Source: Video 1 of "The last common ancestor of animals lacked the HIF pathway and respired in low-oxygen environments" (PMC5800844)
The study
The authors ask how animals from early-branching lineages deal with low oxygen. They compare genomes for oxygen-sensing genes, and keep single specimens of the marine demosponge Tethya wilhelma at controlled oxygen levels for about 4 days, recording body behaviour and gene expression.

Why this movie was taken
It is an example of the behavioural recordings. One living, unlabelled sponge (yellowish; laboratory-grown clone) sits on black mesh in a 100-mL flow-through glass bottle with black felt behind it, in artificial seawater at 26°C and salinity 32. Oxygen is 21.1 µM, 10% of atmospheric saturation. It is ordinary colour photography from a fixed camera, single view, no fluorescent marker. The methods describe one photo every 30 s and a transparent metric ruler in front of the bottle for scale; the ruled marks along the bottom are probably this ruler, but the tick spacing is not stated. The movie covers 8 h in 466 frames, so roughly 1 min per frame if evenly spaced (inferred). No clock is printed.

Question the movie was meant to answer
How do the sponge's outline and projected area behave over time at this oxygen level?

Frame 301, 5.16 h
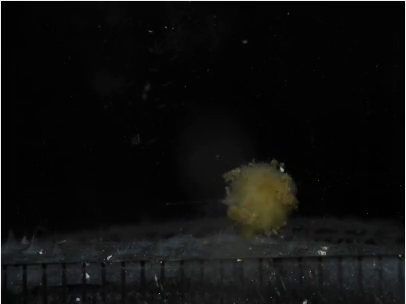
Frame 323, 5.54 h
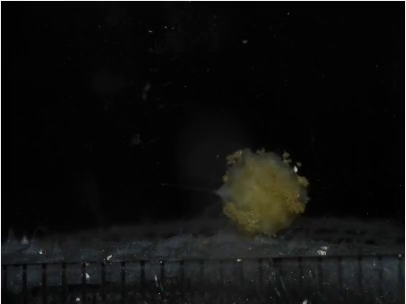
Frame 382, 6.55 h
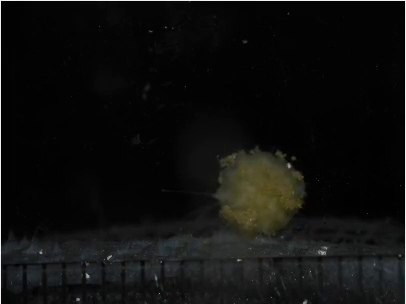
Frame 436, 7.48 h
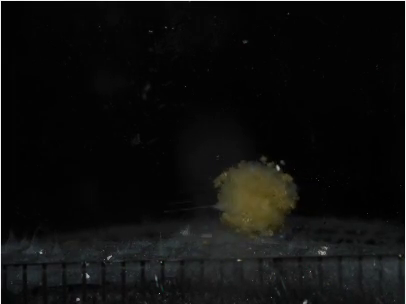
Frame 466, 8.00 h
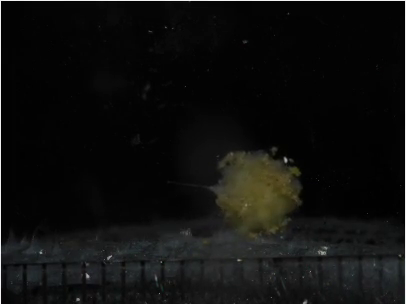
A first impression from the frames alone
Faint strands to the mesh may have tethered the sponge and set the reversed roll of the fourth contraction. In the frames, faint strands run from the lower thread-side flank toward the mesh at about 5.7-6.9 h (frames 333-399), while the body shifts slowly toward that side. The fourth contraction then starts with a roll toward the thread side, unlike the main roll in the first three. Around the minimum the body swings about 20 degrees back, and the strands are not evident at 7.76 or 8.00 h. Inference: attachment extensions may have loaded the body during the plateau, steered the early roll as cortex tension rose, then slipped or let go. Body extensions that attach or assist creeping are known in this species. A contraction that tests or breaks attachments would couple the pumping cycle to locomotion. Strand visibility also depends on lighting and focus, and no strand is seen shortening or breaking.

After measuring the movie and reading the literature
Sponge strands slide before roll; steering not shown
A small round sponge really does have faint strands running toward the mesh it sits on, but they slide inward on their own just before the roll they were said to steer, and the contraction before also began with a weaker roll the same way, so the strands are not shown to cause it.

Tethya wilhelma is a ball-shaped sponge that contracts rhythmically, grows fine extensions and can creep. The first reader proposed that strands to the mesh tethered it and set an unusual roll at its fourth contraction.

Limits first. No strand was cut, no force measured, there is one animal, one view and no second movie. Cause is therefore untested. My own first account, based on outline edges, also failed a direct check and is withdrawn.

What is seen: strands are real, persist for many frames, and move against a fixed mesh and camera. They occur in 3 of 3 expanded phases. The body drifts toward that side in 1 of 3, the third; centroid and surface tracking agree on direction but not on speed. The fourth contraction does tip about 10 degrees toward the thread side and swings back about 17.

What speaks against steering: the early tip toward the thread is found in 2 of 4 contractions, the third being half as large; one goes the other way and one is unclear. The flank strand slides 13 pixels inward over frames 408-431, while the body turns slightly away; the thread-side roll starts at 434. A weak trace at the rim lasts to 433-435, so full loss before the roll is not proven. A line under the body is seen both before and after, so not all strands let go.

What speaks for it: the fourth roll is the largest, follows the only plateau drift to that side, and has no left-right bias in shortening that would set its direction. The flank strand had not returned when the movie ended.

Surface tracking, checked with a synthetic shrinkage, shows that contractions 2 and 3 roll toward the side that shortens first. The first shows side bias without a clear roll. The fourth shortens first at the base. Basal starts are known in this species. Uneven contraction on a small base is thus the simplest account, but the side of the fourth tip stays open. The strand's slide is not matched by the body surface, so drawing-in or release before the contraction remains possible.

The source paper's Methods, searched text, Figures 4 and 5 and reporting form do not treat this. Key older papers on extensions could not be opened. Verdict: real strands, real roll, link not supported.

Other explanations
1. Loaded flank strands steered the fourth roll (about 10%). For: strands meet the mesh horizon on that side; thread-side drift occurs only in plateau 3; the largest thread-side roll follows; c4 has no left-right shortening bias, so something else sets its side. Against: strand slides 13 px inward over frames 408-431, while the body turns up to 3.7 deg away from the thread; c3 rolled the same way. Force was not measured.
2. The strand let go or was drawn in at 408-433, freeing the body (about 15%). For: its slide is not carried by the surface: lower-left flank moves -1.6 px in x over 408-431 and +1.1 px over 426-431, while the strand moves +13 and about +6; no clear turn about the vertical axis. Against: no rupture or recoil seen; the slide began about 25 frames before the roll; weak peaks last to 433-435.
3. Under-body line acts as pivot or anchor (about 12%). For: strongest at 420-431 and back at the same place at 455-464. Against: unseen at the minimum; weak line in plateau 2; same place may be a fixed mesh feature below y 229.
4. Water flow or stir bar (about 5%). For: flow-through bottle, stir bar below mesh; jerky frames 8-18. Against: c4 turns smoothly with shrinkage.
5. Artefact for the strand loss (about 3%): compression leaves ghost threads at 434-437; the slide was measured before these. Static mesh or reflection is excluded for the moving flank strands.

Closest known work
Nearest opened: PMC1502136, T. wilhelma time-lapse: contraction waves from the basal attachment area to the apex; glycine contractions begin basally and the sponge drops toward the substrate; body extensions lengthen and retract; cAMP suggested as a link of cell mobility, locomotion and contraction. Same: species, rhythm, extensions, basal start. Left as new: a time-resolved case of a strand shifting before a roll, and roll direction varying between contractions; no cause.
PMC2749020 (opened): filamentous extensions are spicule bundles with thin tissue and may become stalked buds. Same structure; no contraction mechanics.
PMC8826442 (opened): Arctic sponges seem to crawl, leaving spicule trails. Other taxa, no contraction link.
PMC11347921 (opened): cites contraction work only. PMC4237394 (opened): no match.
Not available to open: Nickel and Brummer 2004 (body extension types and their function in movement) and Nickel 2002 (locomotion), cited; these could already hold the strand behaviour. Searches in checks found nothing on roll direction.

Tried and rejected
My first explanation, that the far side shortens first in contractions 3 and 4 (from outline edges), is withdrawn: surface tracking contradicts it in c3 and finds no side bias in c4. Polar correlation for rotation: recovered a 7-deg synthetic turn but correlation fell to about 0.3 at minima; landmarks used instead. Landmarks in c3 after frame 302 discarded (scores down to 0.56). Corner-based feature tracking failed, no features found, replaced by grid tracking with a positive control. Plateau-1 ridge numbers unused because the long thread crosses both patches. Strand absence in 434-447 not counted as detachment: in c3 strands also fade and are back by 318-324. By frames 448-466 the flank strand had not returned (ridge 0.35 against 1.25 in frames 320-336; none in images), which fits loss, but the window is fixed and the movie ends.

